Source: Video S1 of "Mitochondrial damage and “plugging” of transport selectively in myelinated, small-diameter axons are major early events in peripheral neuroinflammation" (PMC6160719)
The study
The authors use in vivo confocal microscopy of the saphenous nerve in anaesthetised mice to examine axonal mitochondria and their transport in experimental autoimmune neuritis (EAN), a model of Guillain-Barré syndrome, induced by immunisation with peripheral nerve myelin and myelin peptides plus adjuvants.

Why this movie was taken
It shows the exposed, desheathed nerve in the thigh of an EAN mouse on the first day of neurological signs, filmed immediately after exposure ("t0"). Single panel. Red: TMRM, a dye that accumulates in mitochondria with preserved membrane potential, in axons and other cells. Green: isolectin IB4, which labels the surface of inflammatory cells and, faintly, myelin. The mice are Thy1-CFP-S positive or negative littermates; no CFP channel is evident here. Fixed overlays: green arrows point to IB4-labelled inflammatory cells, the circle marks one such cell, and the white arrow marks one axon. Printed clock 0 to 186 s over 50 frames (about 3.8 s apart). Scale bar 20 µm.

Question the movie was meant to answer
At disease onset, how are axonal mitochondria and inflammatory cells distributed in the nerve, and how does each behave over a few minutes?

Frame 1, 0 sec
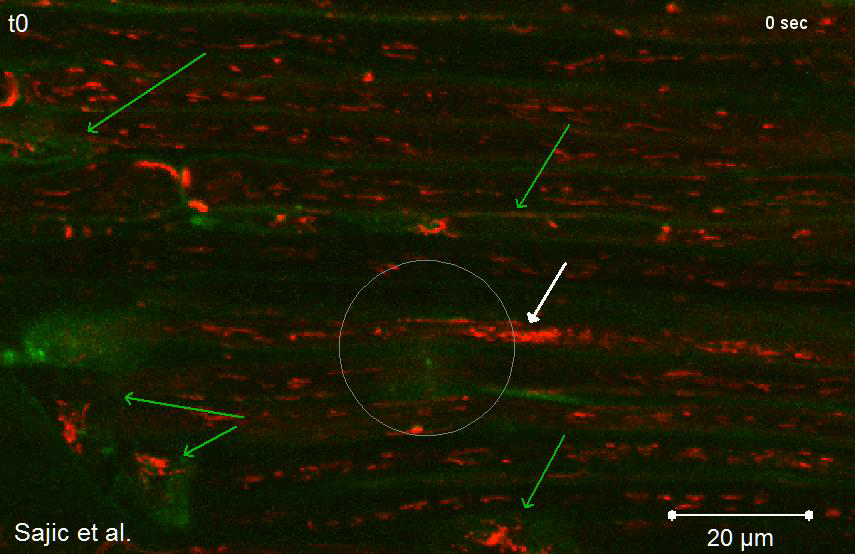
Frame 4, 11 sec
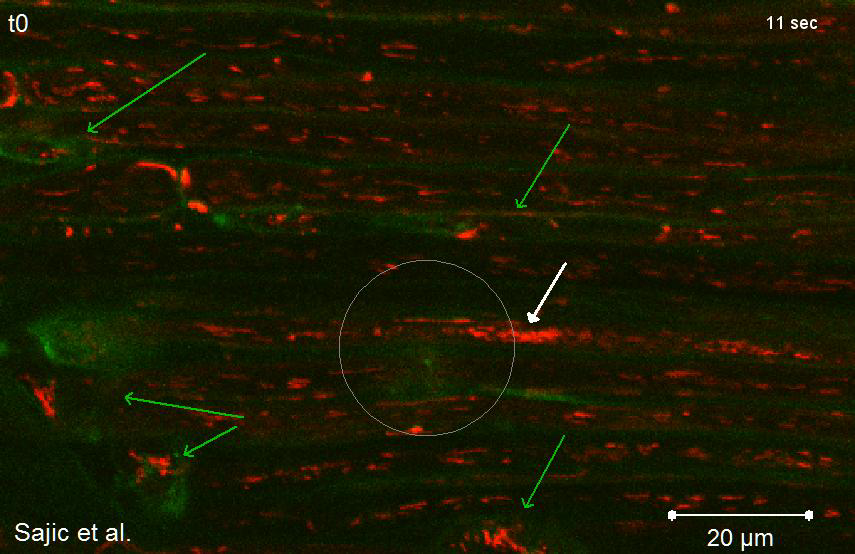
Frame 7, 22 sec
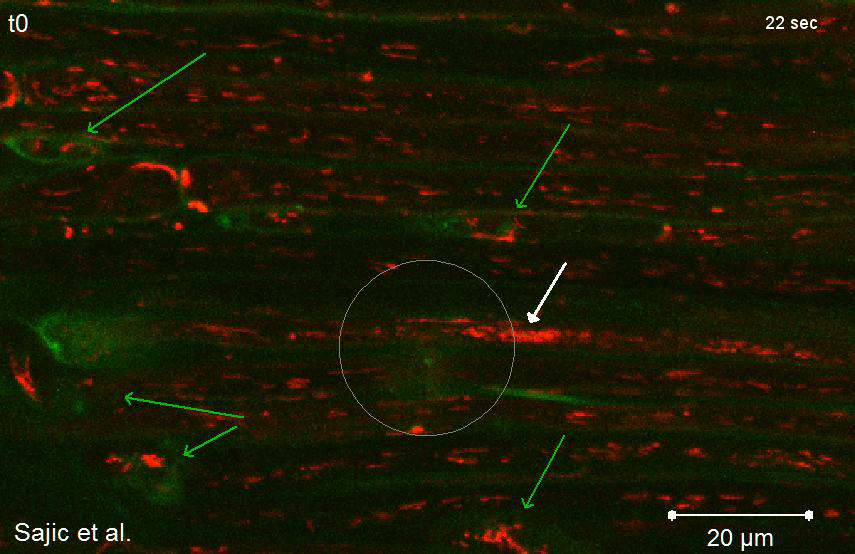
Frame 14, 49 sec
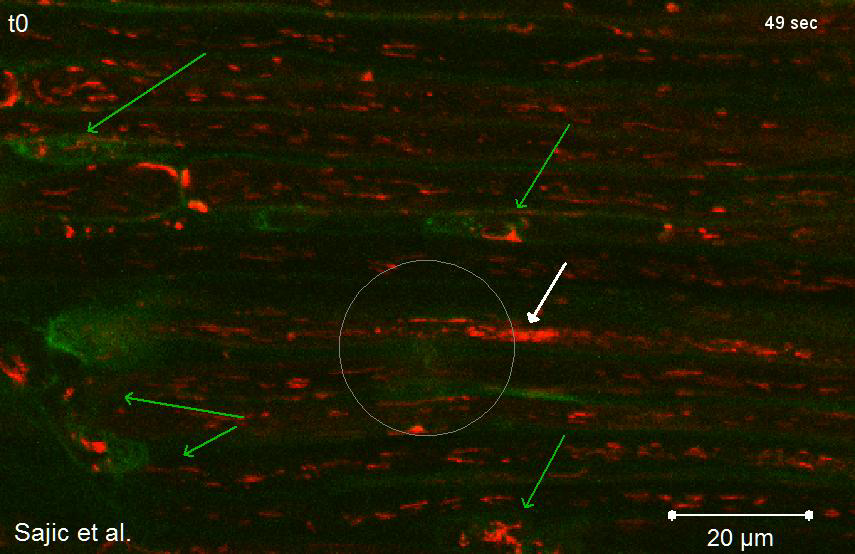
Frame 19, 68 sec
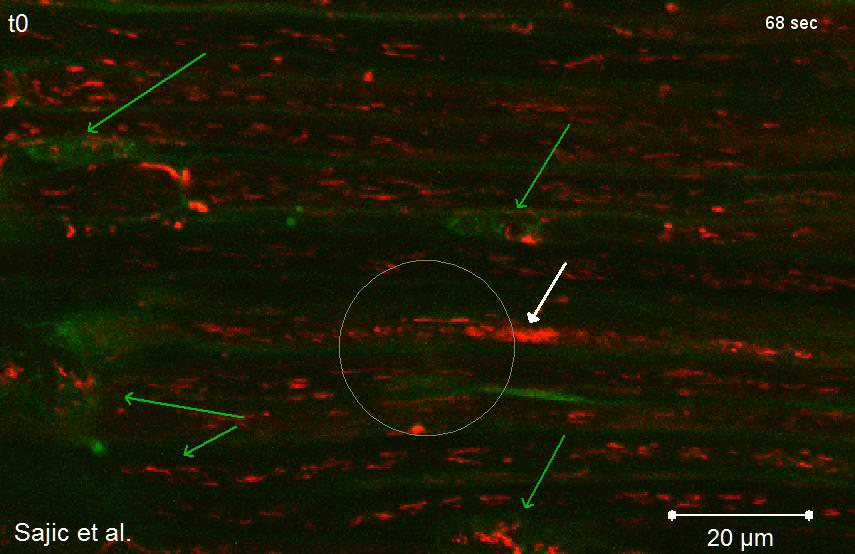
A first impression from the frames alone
The axon with the dense mitochondrial cluster appears continuous with the blunt IB4-labelled profile, so the profile may be a swollen myelin end, node or interruption of that fibre. Seen: the profile lies on the same line as the arrowed axon. It tapers into the stretch where that axon's TMRM rods begin, and the dense cluster sits roughly 70 µm further along. Inside the profile there are only faint TMRM wisps, plus one small fixed spot clear from about 140 s. A thin IB4-labelled strand runs on from its tip at about 45-68 s. Inference: the profile may be a paranodal myelin end or a swollen or damaged fibre end. The cluster would then lie in the same fibre as a lesion, not in an unrelated axon near a macrophage. The notes treated the two separately. A tilted fibre leaving the focal plane or an overlying macrophage would look similar.

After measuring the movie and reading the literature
Supposed damaged nerve end is probably an immune cell
A blunt green shape lined up with a nerve fibre holding a dense clump of mitochondria looks like that fibre's damaged end, but its tip shifts and fades within three minutes, its label spreads beyond the fibre and the authors mark it as an inflammatory cell, so it is more likely an immune cell lying on the fibre, although no marker or depth series proves this.

The deciding tests, a depth series and markers for macrophages, myelin and nodes, cannot be run on these single-plane movies. What follows concerns one profile on one axon.

The first reader saw that the axon with the dense mitochondrial cluster, followed left, runs into a blunt green profile, and suggested a swollen or interrupted fibre end. The alignment is real. The axon's red haze continues into the profile at 24-34 against 11-14 outside, and the green-only tip shows this is not leakage between channels. The cluster lies 50-70 µm away.

The lesion reading is not supported. The profile's front shifts with an SD of 9.2 pixels, against 3.6 for a fixed IB4 streak measured the same way, and its tip fades from 61 to 33 while the streak does not. Wisps inside shift with the front. The label is about 9 µm wide, beyond the 3-5 µm axon haze, and veers off its axis. As the tip fades, axon haze appears in its place, so the axon probably continues beneath. In the one other movie with IB4, 40 minutes later, a clear inflammatory cell with mitochondria overlaps the site and the axon disappears under it. Fig. 1c arrows this very profile as an inflammatory cell.

Several measurements go against a simple cell. The base stays constant. Two of two mobile cells I measured travelled about 13 and 31 µm, which the profile did not. A myelin ridge in a corridor crossed by cells also faded, from 38 to 30, so fading alone is weak evidence. Bright mitochondria are nearly absent. A passing cell adds to the tip signal, and the later cell is offset. In Videos S3 and S4, one of two arrowed clustered fibres has a bulb tapering to a node-like constriction about 15 µm from its cluster; there is no IB4 there, but it keeps a nodal reading alive. I put an out-of-plane, non-migrating inflammatory cell at 0.68, fixed paranodal label with mobile cells at the tip at 0.17, and a fibre end at 0.11.

The paper already shows this profile as an inflammatory cell and links damaged mitochondria to immobile cells beside the axon. Macrophage entry at nodes and mitochondria gathering at the distal node in healthy nerve are also in print. All that is left is that this second cell lies in line with the clustered axon. One axon cannot separate that from chance, and contact and cause are untested.

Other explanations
(a) Composite: fixed paranodal or Schwann label at the base plus mobile cells at the tip, about 0.17. For: base constant while the tip varies; a cell with bright mitochondria passes the tip at frames 16-30. Against: the base too is oblique and wider than the fibre; no nodal constriction seen here. 
(b) Swollen myelin end, node or interruption of the fibre, as the first reader proposed, about 0.11. For: alignment, axon haze inside, IB4 faintly labels myelin, the S1 legend mentions a node of Ranvier without locating it, and 1 of 2 arrowed clustered fibres in S3/S4 has a tapering bulb and constriction near its cluster. Against: off-axis label, tip changes in minutes, haze continuing left late, no such end in S2, Fig. 1c arrow. 
(c) Only a fibre tilting out of focus, about 0.04. For: neighbouring fibres also stop near this border and later extend left. Against: 0 of the 2 neighbouring fibres measured has such a green cap.

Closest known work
Nearest: PMC6160719 (source, opened): same field, calls the profile an inflammatory cell, pairs the cluster with the encircled cell. What is left as new is only the in-plane alignment of this second cell with the clustered axon. 
PMC7320037 (opened, passages): review of macrophage-associated demyelination, with proposed macrophage entry at nodes and paranodes; same kind as rival (a), no live mitochondrial clusters in the passages read. 
PMC11544082 (opened, passages): intravital mouse sciatic nerve, mitochondria accumulate at the distal node; relevant to rival (b), healthy nerve. 
PMC3876979 and PMC10901618: title and abstract opening only.

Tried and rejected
Drift: at most 1.65 px. Bleed-through: excluded by the green-only tip. Bleaching: fixed streak did not fade. First control run failed: the boxes for the known cells were misplaced and a threshold locked on the box edge; repeated correctly in a check. The 'upper myelin' box of a check missed the myelin ridge, so its constancy is withdrawn; the true ridge faded from 38.0 to 30.2. Earlier claim that S3/S4 show no comparable shape: withdrawn. Template registration S1 to S2: unconstrained matches disagreed; one landmark gave -5,+1 px at score 0.65, used only for approximate overlap. Front outlier at frame 45 and dim frame 19 not relied on.

